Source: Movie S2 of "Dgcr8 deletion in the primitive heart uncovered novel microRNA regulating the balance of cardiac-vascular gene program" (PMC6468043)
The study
The authors delete Dgcr8, a gene needed to process microRNAs, in early cardiovascular progenitors of mouse embryos using Mesp1-Cre, and examine the heart and its gene expression.

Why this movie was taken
It is part of the basic description of the mutant embryos, cited together with a companion movie that is probably the Mesp1-Cre; Dgcr8 loxP/+ control. It shows one E9.5 embryo, labelled Mesp1 Cre/+; Dgcr8 loxP/loxP; Rosa26 (conditional knockout). Green is EGFP from the Rosa26 mTmG reporter, switched on by Cre in Mesp1-expressing cells and their descendants; the paper says the whole heart tube is normally strongly GFP positive from E8.5. The red tdTomato of cells without Cre activity is not shown. Single panel, fluorescence; the printed clock runs from 0 to 17.02 s, about 0.1 s per distinct frame. The length of the yellow scale bar is not stated for the movie. No structures are labelled.

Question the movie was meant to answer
What do the embryo and its heart look like, and what movement is visible, at E9.5 with this genotype?

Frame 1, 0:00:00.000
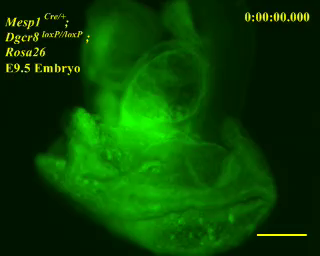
The heart of a mouse embryo at E9.5 is normally a looped, beating tube: myocardium surrounds an endocardial lining, a pericardial cavity encloses it, and contraction waves drive blood from the inflow end through the ventricle to the outflow tract. Its cells descend largely from Mesp1-expressing mesoderm, which also contributes to head mesoderm and to vessels outside the embryo. Here Cre in that lineage both deletes Dgcr8 and switches on EGFP. DGCR8 partners with Drosha to cut primary microRNAs, so descendant cells should lose most canonical microRNAs as existing stocks decay. EGFP reports Cre history, not microRNA level or contraction. The movie asks whether a heart built from such cells forms and moves.

EGFP-positive mesoderm has clearly contributed to this embryo. The strongest signal lies at the base of a large, rounded, thin-walled sac below the head, and this is probably the heart. In the companion Dgcr8 loxP/+ embryo of the same age, the heart also appears as a rounded EGFP-positive ring with a dim centre, but with a broader, brighter wall. The sac here could therefore be a thin-walled heart chamber, although a pericardium swollen with fluid could look similar. The folded, weaker EGFP-positive tissue beneath is probably yolk sac, whose mesoderm shares this lineage. One frame cannot show beating, and chamber boundaries are not resolved.

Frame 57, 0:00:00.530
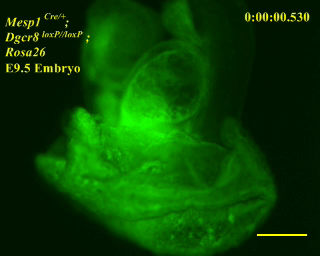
The heart is at rest over this half second. The strongly EGFP-positive tissue at the base of the sac keeps its outline and position, with no inward pull or passing wave, and the sac neither empties nor fills. Warm E9.5 mouse hearts beat about twice a second (roughly 110 to 125 beats per minute in culture, PMC3229565) and more slowly when cooled, so half a second without a beat would already be slow for a warm heart. It does not show that the heart has stopped.

The picture sharpens over the same period, which makes two nested contours around the dim interior easier to see. They fit a thin heart wall inside a pericardial layer, but could also be two layers of pericardium and body wall. Only movement of one contour against the other would separate these. The probable yolk sac below holds its folds and shows no visible pulse.

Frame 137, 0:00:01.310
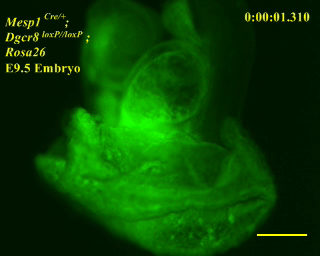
The heart makes a first clear, shallow beat. The thin inner wall facing the head is already drawing inward at 0.82 s, is farthest from the outer layer at about 1.0 s, and has returned more than halfway by 1.31 s. At its peak the gap between the layers is about a quarter wider than at rest. The strongly EGFP-positive base softens slightly with the pull, while the head and outer layer hold their places.

Only the inner contour pulls in and springs back, which fits myocardium shortening inside the pericardium. The dim interior is therefore more likely a heart chamber than pericardial fluid, and the fine strands that shift with its wall are probably part of its inner meshwork, such as endocardium or trabeculae. The wall moves by only about 2 to 3% of the chamber's width, so the beat displaces little on this side. Some contractile muscle has formed from Cre-marked progenitors, but one beat gives no rhythm, and neither microRNA loss nor cooling can be named as the cause of its shallowness.

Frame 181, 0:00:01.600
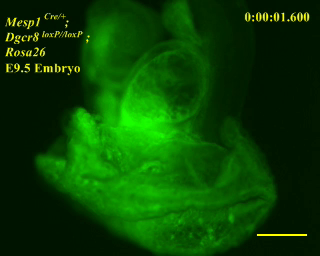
The heart finishes relaxing and makes no new beat. Between 1.31 and 1.60 s the thin inner wall facing the head moves back outward almost to its resting place, narrowing the gap from the outer layer, and the strongly EGFP-positive base regains its distinct rounded border. Muscle cells are probably clearing the last calcium from the beat while fluid pressure and elastic recoil push the stretched wall out.

The fine strands across the chamber settle back with the wall and keep their pattern. They are therefore more likely a cellular network attached to the wall than blood cells or debris drifting in fluid. The chamber regains its earlier outline, so any volume displaced by the beat was small or was quickly replaced.

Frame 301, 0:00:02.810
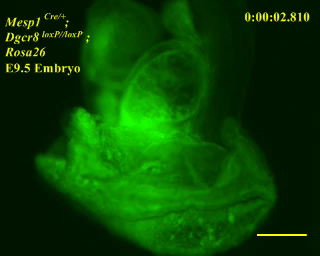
The heart rests for most of this interval and then begins its second beat. From about 1.6 to 2.5 s the thin inner wall facing the head and the strongly EGFP-positive base hold still. By 2.81 s the wall has started inward, by roughly a quarter of the first beat's excursion, and the lower border of the chamber away from the bright base shifts slightly as well. The outer layer and head stay put.

The beat is therefore followed by about a second of rest, in which pacemaker cells probably depolarize slowly toward the next impulse. At a warm E9.5 rate the heart would have beaten several times by now, so this rhythm is slow. Cooling on the microscope is a likely contributor: the companion Dgcr8 loxP/+ embryo also beats only once every 2.3 s or so. Slowness by itself is therefore not evidence of microRNA loss.

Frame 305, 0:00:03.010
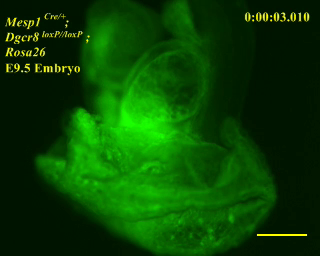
The heart contracts in its second beat. Along the side facing the head, the inner contour draws quickly away from the outer one within 0.2 s, widening the dim gap between them. The outer contour and head hold their places, so drift of the whole embryo does not explain it. The shift is small, but it matches the first beat about 2 s earlier in place, direction and size, which argues against a focus change.

An inward pull of only the inner layer fits a thin myocardial wall shortening inside the pericardium, around a distended chamber whose strands are probably inner meshwork. The strongly EGFP-positive base softens and dims slightly with the pull, so it takes some part. Any shortening is shallow, and the frames do not show blood being ejected. A slow rhythm of shallow beats fits the movement so far, but its cause remains open.

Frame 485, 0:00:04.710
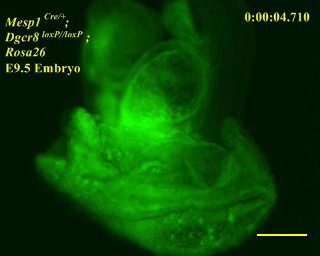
The heart relaxes from its second beat and then rests. The thin inner wall facing the head has returned about halfway by 3.21 s, is nearly back at 3.5 s and holds still from 3.8 to 4.7 s, while the head and outer layer stay put. The stretch nearest the base starts outward first, and the end of the chamber farthest from the base is still drawn in at 3.21 s. The strongly EGFP-positive base becomes distinct again, and the strands shift back with the wall.

The lag of about 0.2 s along the wall suggests that contraction spreads away from the base as an impulse passing from cell to cell, although one stretch of muscle could also be tugging the next. Relaxation probably follows as heart muscle cells clear calcium and fluid pressure re-expands the wall. If so, Dgcr8-targeted progenitors made excitable, contractile, coupled muscle, though leftover microRNAs or unrecombined cells could contribute. The chamber stays distended and no blood flow is visible, so pumping looks poor.

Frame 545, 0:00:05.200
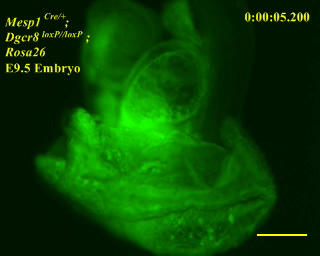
The heart makes its third beat. The thin inner wall facing the head is at rest at 4.71 s, is fully drawn away from the outer layer by 4.91 s, and is still held in at 5.20 s. The strands nearby shift with the wall, and the upper border of the strongly EGFP-positive base softens, as in the earlier beats. The outer layer and head stay put, so whole-embryo drift is unlikely, and the probable yolk sac's margin shifts only faintly.

A third repeat of the same pattern, again about 2 s after the last, supports spontaneous beating driven by a slow pacemaker whose impulse reaches this wall. Cooling could account for the rate. The pull is fast and the wall then stays shortened for a few tenths of a second, as expected while calcium remains high in the muscle cells. The chamber remains distended throughout, so each contraction probably displaces little fluid. Relaxation from this beat is not yet visible.

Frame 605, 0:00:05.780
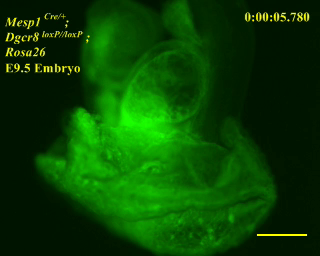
The heart relaxes from its third beat. By about 5.5 s the thin inner wall facing the head has moved most of the way back toward the outer layer, closing the gap that was open at 5.2 s, and by 5.78 s it is at rest. The strongly EGFP-positive base regains its distinct rounded border, while the head and outer layer stay in place. Three similar pull-and-return cycles now make spontaneous beating far more likely than focus change.

The whole excursion, from first pull to full return, lasts about 1 s, so the heart spends roughly half of each 2 s cycle at rest. The pull is quicker than the return, as expected when muscle shortens actively and re-expands passively while its cells clear calcium. The chamber refills to its former outline after only a shallow excursion. The probable yolk sac's margin also settles back very slightly, which could be fluid pushed by the beat or a mechanical tug, so useful pumping remains undemonstrated.

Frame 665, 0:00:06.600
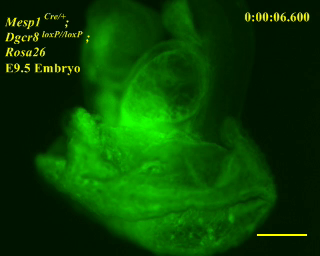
The heart rests between beats and then begins to contract again. From 5.8 to about 6.4 s, the thin inner wall keeps its spacing from the outer layer, the strongly EGFP-positive base holds its rounded border, and the strands keep their places. The chamber neither empties further nor swells, so its re-expansion was complete soon after the last beat. At 6.60 s the wall has just started inward, by about a fifth of a full excursion.

This supports a cycle of brief, shallow contraction followed by a rest of similar or slightly greater length, in which pacemaker cells are probably depolarizing slowly toward their next impulse. The new pull starts a little under 2 s after the last one, close to the earlier spacing. Cooling could explain the slow rate, because the companion Dgcr8 loxP/+ embryo beats at least as slowly.

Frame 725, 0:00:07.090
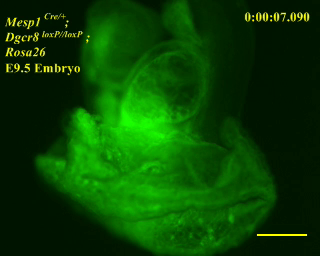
The heart makes its fourth beat and is already relaxing by the end of the interval. The thin inner wall facing the head reaches its innermost position at about 6.8 s, when the gap from the outer layer is widest, and has returned by about 40% at 7.09 s. The far side of the chamber shows no clear inward movement. The upper border of the strongly EGFP-positive base softens again, while the outer layer and head stay put.

The wall does not move all at once. The stretch nearest the base is well on its way out at 7.09 s, while the end of the chamber farthest from the base is still drawn in. That order repeats from earlier beats and fits a contraction spreading away from the base over about 0.2 s. Four beats about 2 s apart make a slow, fairly regular pacemaker likely, at roughly 30 per minute. The excursion remains shallow, with no visible ejection, and the cause of its shallowness stays open.

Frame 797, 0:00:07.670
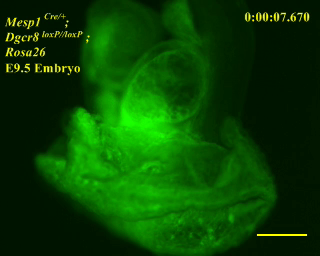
The heart finishes relaxing from its fourth beat. By about 7.4 s the thin inner wall facing the head is nearly back toward the outer layer, and by 7.67 s the gap between them is at its resting width. The upper border of the strongly EGFP-positive base becomes rounded and distinct again, and the strands shift back with the wall, while the head and outer layer stay put.

Four pull-and-return cycles, each with most of its relaxation within about half a second, make slow spontaneous beating the best explanation. The wall and base change together, so they are probably mechanically continuous, and the delay toward the end farthest from the base suggests that the impulse also spreads through them. Some contractile muscle therefore works in this Dgcr8-targeted heart, but the chamber returns to its distended outline with no visible ejection. Poor pumping remains an inference, and its cause is still open.

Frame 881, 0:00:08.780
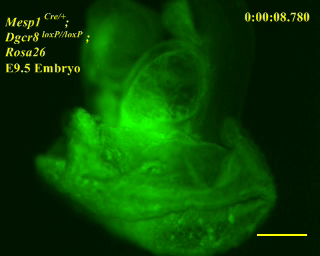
The heart rests, then makes its fifth beat. From 7.67 to 8.25 s the thin inner wall facing the head keeps its resting distance from the outer layer, and the strongly EGFP-positive base stays rounded and distinct. By 8.54 s the wall has covered about a third of its inward path, and at 8.78 s it is fully drawn in, with the gap at its widest and the base's border softened. The outer layer and head stay put.

This pull starts between 8.25 and 8.54 s, nearly 2 s after the fourth, so four successive intervals now match within the sampling limits. That supports a single dominant pacemaker, which in other embryos lies at the inflow end, although no impulse origin is visible here. The shift is the same size as in earlier beats, with no sign of weakening or recovery. The chamber remains distended, ejection is not seen, and relaxation is still to come.

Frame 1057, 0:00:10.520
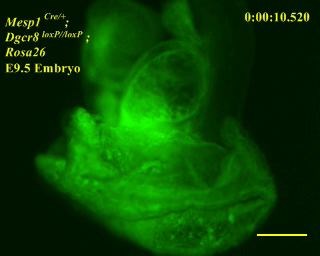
The heart relaxes from its fifth beat, rests, and begins a sixth. By about 9.4 s the thin inner wall facing the head is nearly back at its resting distance from the outer layer. The wall, strands and strongly EGFP-positive base then change little through 10.23 s. At 10.52 s the wall has moved inward by about a third of its usual excursion and the base's border softens, while the head and outer layer stay put. The change is small, but it has the same place and direction as the start of earlier beats.

The new pull starts a little under 2 s after the fifth, which fits one slow pacemaker. About half of each cycle is rest, so low output probably reflects both few beats and shallow shortening of thin muscle. The chamber re-expands to the same distended outline, with no visible ejection. Cooling could explain the rate, and microRNA loss remains an untested cause of the weakness.

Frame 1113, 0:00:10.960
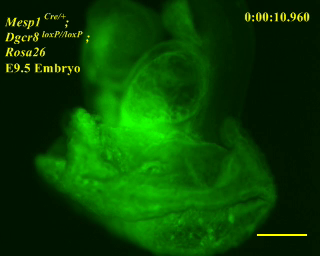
The heart completes the pull of its sixth beat by 10.72 s and is already relaxing at 10.96 s. The thin inner wall facing the head moves from about a third of its excursion to fully drawn in, then comes back roughly halfway, while the head and outer layer stay put. Near the end of the chamber farthest from the base, the wall is still drawn in at 10.96 s, so the contraction again seems to pass from the base toward that end.

The position of the wall settles which phase is contraction. It leaves its long-held resting place by moving away from the outer layer and then returns, so the wider gap marks muscle shortening and not the end of an outward bulge. The strands across the chamber move inward with the wall, as expected of meshwork anchored to it. The slow rhythm and shallow excursion are unchanged. The chamber stays distended, with no visible ejection.

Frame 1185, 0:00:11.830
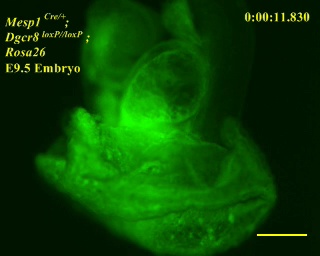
The heart finishes relaxing from its sixth beat and then rests. Between 10.96 and 11.25 s the thin inner wall facing the head covers most of the remaining distance back toward the outer layer, by about 11.5 s the gap is at its resting width, and it does not change further to 11.83 s. The strongly EGFP-positive base regains its distinct border, and the outer layer and head stay put.

The return takes about 0.8 s from the innermost position, with most of it in the first half second, whereas the inward pull takes about 0.3 to 0.4 s. Fast inward and slower outward motion fits active muscle shortening followed by passive re-expansion, probably driven by fluid pressure and elastic recoil as muscle cells clear calcium. At the roughly 2 s rhythm, the next pull would be due at about 12.4 s. The chamber again ends distended, with no visible ejection.

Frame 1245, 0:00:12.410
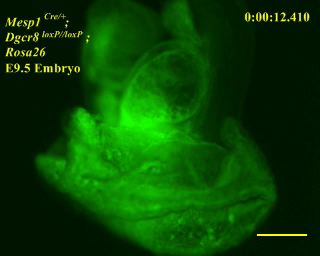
The heart rests through 12.41 s. The thin inner wall facing the head keeps the same distance from the outer layer, and the strongly EGFP-positive base holds its rounded border. Slight differences in the strands stay within frame-to-frame flicker. The wall rests at the same place after every beat, probably where fluid pressure inside the chamber balances the stretch of the relaxed wall, so the chamber is neither swelling nor emptying from beat to beat.

The next pull was due at about 12.4 s and is not yet visible. That is no evidence of a missed beat, because the estimate is uncertain by a few tenths of a second and this stretch shows only three distinct moments. A pull soon after this would keep the roughly 2 s rhythm, while a much longer pause would suggest an irregular pacemaker or an impulse that failed to reach this wall. The chamber remains distended, with no visible ejection.

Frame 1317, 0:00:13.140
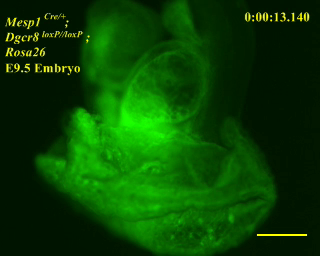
The heart makes its seventh beat, close to when it was due. Between 12.41 and 12.61 s the thin inner wall facing the head pulls inward, opening a clearer gap from the outer layer. It is still held in at 12.85 s, and by 13.14 s it has returned about four fifths of the way. The outer layer and head stay put.

Most of the inward move fits within about 0.2 s, while the return takes longer. This repeats the fast-in, slower-out pattern of the earlier beats and fits muscle shortening followed by relaxation and passive re-expansion. A pull about 2 s after the last also argues against a missed beat and for one slow, fairly steady pacemaker. The strongly EGFP-positive base softens with the pull but shifts little, so shortening remains shallow. The chamber returns toward its distended outline with no visible ejection. The slow rate alone does not point to microRNA loss, since the companion Dgcr8 loxP/+ embryo beats no faster.

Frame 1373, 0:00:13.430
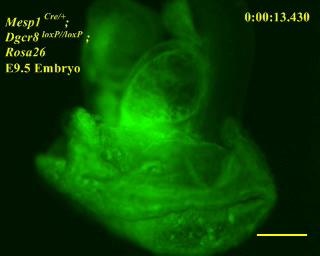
The heart completes its relaxation and comes to rest, with no new pull. The thin inner wall facing the head covers the last fifth of its way back toward the outer layer by 13.43 s, and the strongly EGFP-positive base has its distinct rounded border. The strands near the top of the chamber look slightly different because this end of the chamber is the last to settle.

The return from the seventh beat therefore follows the same course as earlier ones, so relaxation does not visibly vary between beats. Pacemaker cells are probably drifting toward their next impulse, and the roughly 2 s rhythm would put the next pull near 14.5 s. The chamber remains distended, with no visible ejection.

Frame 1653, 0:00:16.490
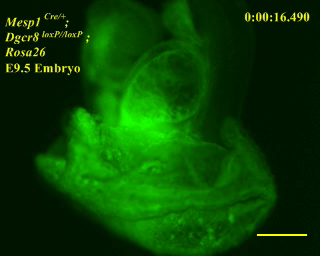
The heart makes an eighth beat, rests, and starts a ninth by 16.49 s. The thin inner wall facing the head is at rest to about 14.0 s, is nearly fully drawn away from the outer layer by 14.30 s and still held in at 14.50 s, and has returned by about 15.1 to 15.4 s. It then holds still through 16.29 s. At 16.49 s it has moved inward by a small fraction of its usual excursion. The strongly EGFP-positive base softens and recovers with the beat, and the outer layer and head stay put.

The eighth pull begins between 14.0 and 14.3 s, some 0.2 to 0.3 s earlier than a strict 2 s rhythm would put it, and the rest that follows is longer. The pacemaker therefore varies slightly from beat to beat while the impulse still reaches this wall each time. The beats neither strengthen nor fade, so the muscle shows no sign of tiring or recovering over these seconds. The chamber remains distended with no visible ejection, and the cause of its shallow beating stays open.

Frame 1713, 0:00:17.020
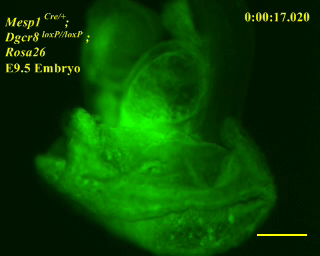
The heart makes its ninth beat and is relaxing as the interval ends. The thin inner wall facing the head, just starting inward at 16.49 s, is fully drawn in at 16.78 s with the gap at its widest, and has returned about a third of the way by 17.02 s, while the end of the chamber farthest from the base is still drawn in. The outer layer and head stay put, and the strongly EGFP-positive base softens as before.

This beat comes about 2.4 s after the eighth, which itself came early at about 1.7 s. The two intervals together are close to two ordinary cycles, so the pacemaker probably varied once and is not clearly slowing.

Overall, Cre-marked mesoderm has built a heart in this embryo that beats spontaneously, at about 30 beats per minute, with contraction probably spreading away from its bright base. Its shortening is shallow, its probable chamber remains distended and ejection is never visible. The rate does not set it apart, since the companion Dgcr8 loxP/+ embryo beats no faster, whereas its heart narrows from all sides at each beat. Attributing the weakness to microRNA loss would still need several embryos of each genotype filmed in the same way.

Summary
In the E9.5 mouse heart, pacemaker cells trigger myocardium to shorten around its endocardial lining and push blood toward the outflow. Here Mesp1-lineage cells, marked by EGFP, have built a rounded, thin-walled heart with its strongest signal at the base, probably inside a separate pericardial layer. The heart beats shallowly and fairly regularly: nine contractions, strongest near 1.0, 3.0, 5.0, 6.8, 8.8, 10.7, 12.7, 14.4 and 16.8 s, or about 30 per minute. At each beat the inner wall draws away from the outer layer while the head stays put, moving about 2 to 3% of the chamber's width. The pull takes 0.3 to 0.4 s. The wall is mostly back half a second later and fully back after about 0.8 s, probably as muscle clears calcium and fluid re-expands the chamber. The end farthest from the base lags by 0.15 to 0.2 s, so contraction probably spreads away from the base. The chamber stays distended throughout, with no visible ejection.

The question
The movie answers this well for form and movement. It shows an embryo with a Mesp1-lineage heart that repeatedly contracts. The wide gap on the head side at 3.01, 6.80 and 16.78 s, compared with 0 and 11.83 s, shows inward movement, and its regular return makes focus drift unlikely. The heart looks like a ballooned, thin-walled chamber, but chambers, looping and blood are not resolved. The probable yolk sac shifts very slightly with each beat, from a fluid push or a mechanical tug. In the companion Dgcr8 loxP/+ embryo, the heart beats every 2.3 s, no faster than here, so the slow rate is probably due to filming conditions such as cooling; warm E9.5 hearts beat 109 to 126 times a minute (PMC3229565). That control heart has a broader EGFP-positive wall, narrows from all sides, and completes each beat in less than half the time. These differences fit weak, slow muscle after Dgcr8 loss, but rest on one embryo of each genotype seen from different angles.

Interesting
1. The eighth beat came early, about 1.7 s after the seventh, and the ninth followed after about 2.4 s; other intervals were 1.8 to 2.0 s. The sum is close to two normal cycles, so one early beat is more likely than a slowing pacemaker. Confidence is moderate, because sampling is every 0.2 to 0.3 s. Longer recordings at 37 °C beside controls would test it.

2. The heart wall moves little and stays drawn in for longer than in the control (about 0.4 s against 0.2 s at half depth). Slow calcium handling, thin muscle or poorly organised sarcomeres could explain this. In the companion Fluo-4 movies, one cluster of wild-type heart cells fires every 2.5 s, whereas one mutant cluster fires irregularly, 6 to 19 s apart, with calcium rising and falling about three times more slowly. I am fairly confident of the shallow, slow movement, but not of its cause. Volume imaging, sarcomere staining and calcium imaging in whole hearts could separate these. The strands moving with the wall could be endocardial or trabecular meshwork, which endomucin and myosin staining would identify.

3. The probable yolk sac holds EGFP-positive clusters, and I see no branching vessel tree, whereas the control's lower membrane carries broad, branching, vessel-like cords. In other mouse embryos weak atrial contraction leaves yolk sac vessels unremodelled (PMC4138559). Confidence is low, since folds and viewing angle could hide vessels. PECAM1 and globin staining, plus blood-cell tracking, would test this. Mesp1-Cre also targets yolk sac mesoderm, so a heart-restricted Cre could show whether any defect is secondary to poor flow.

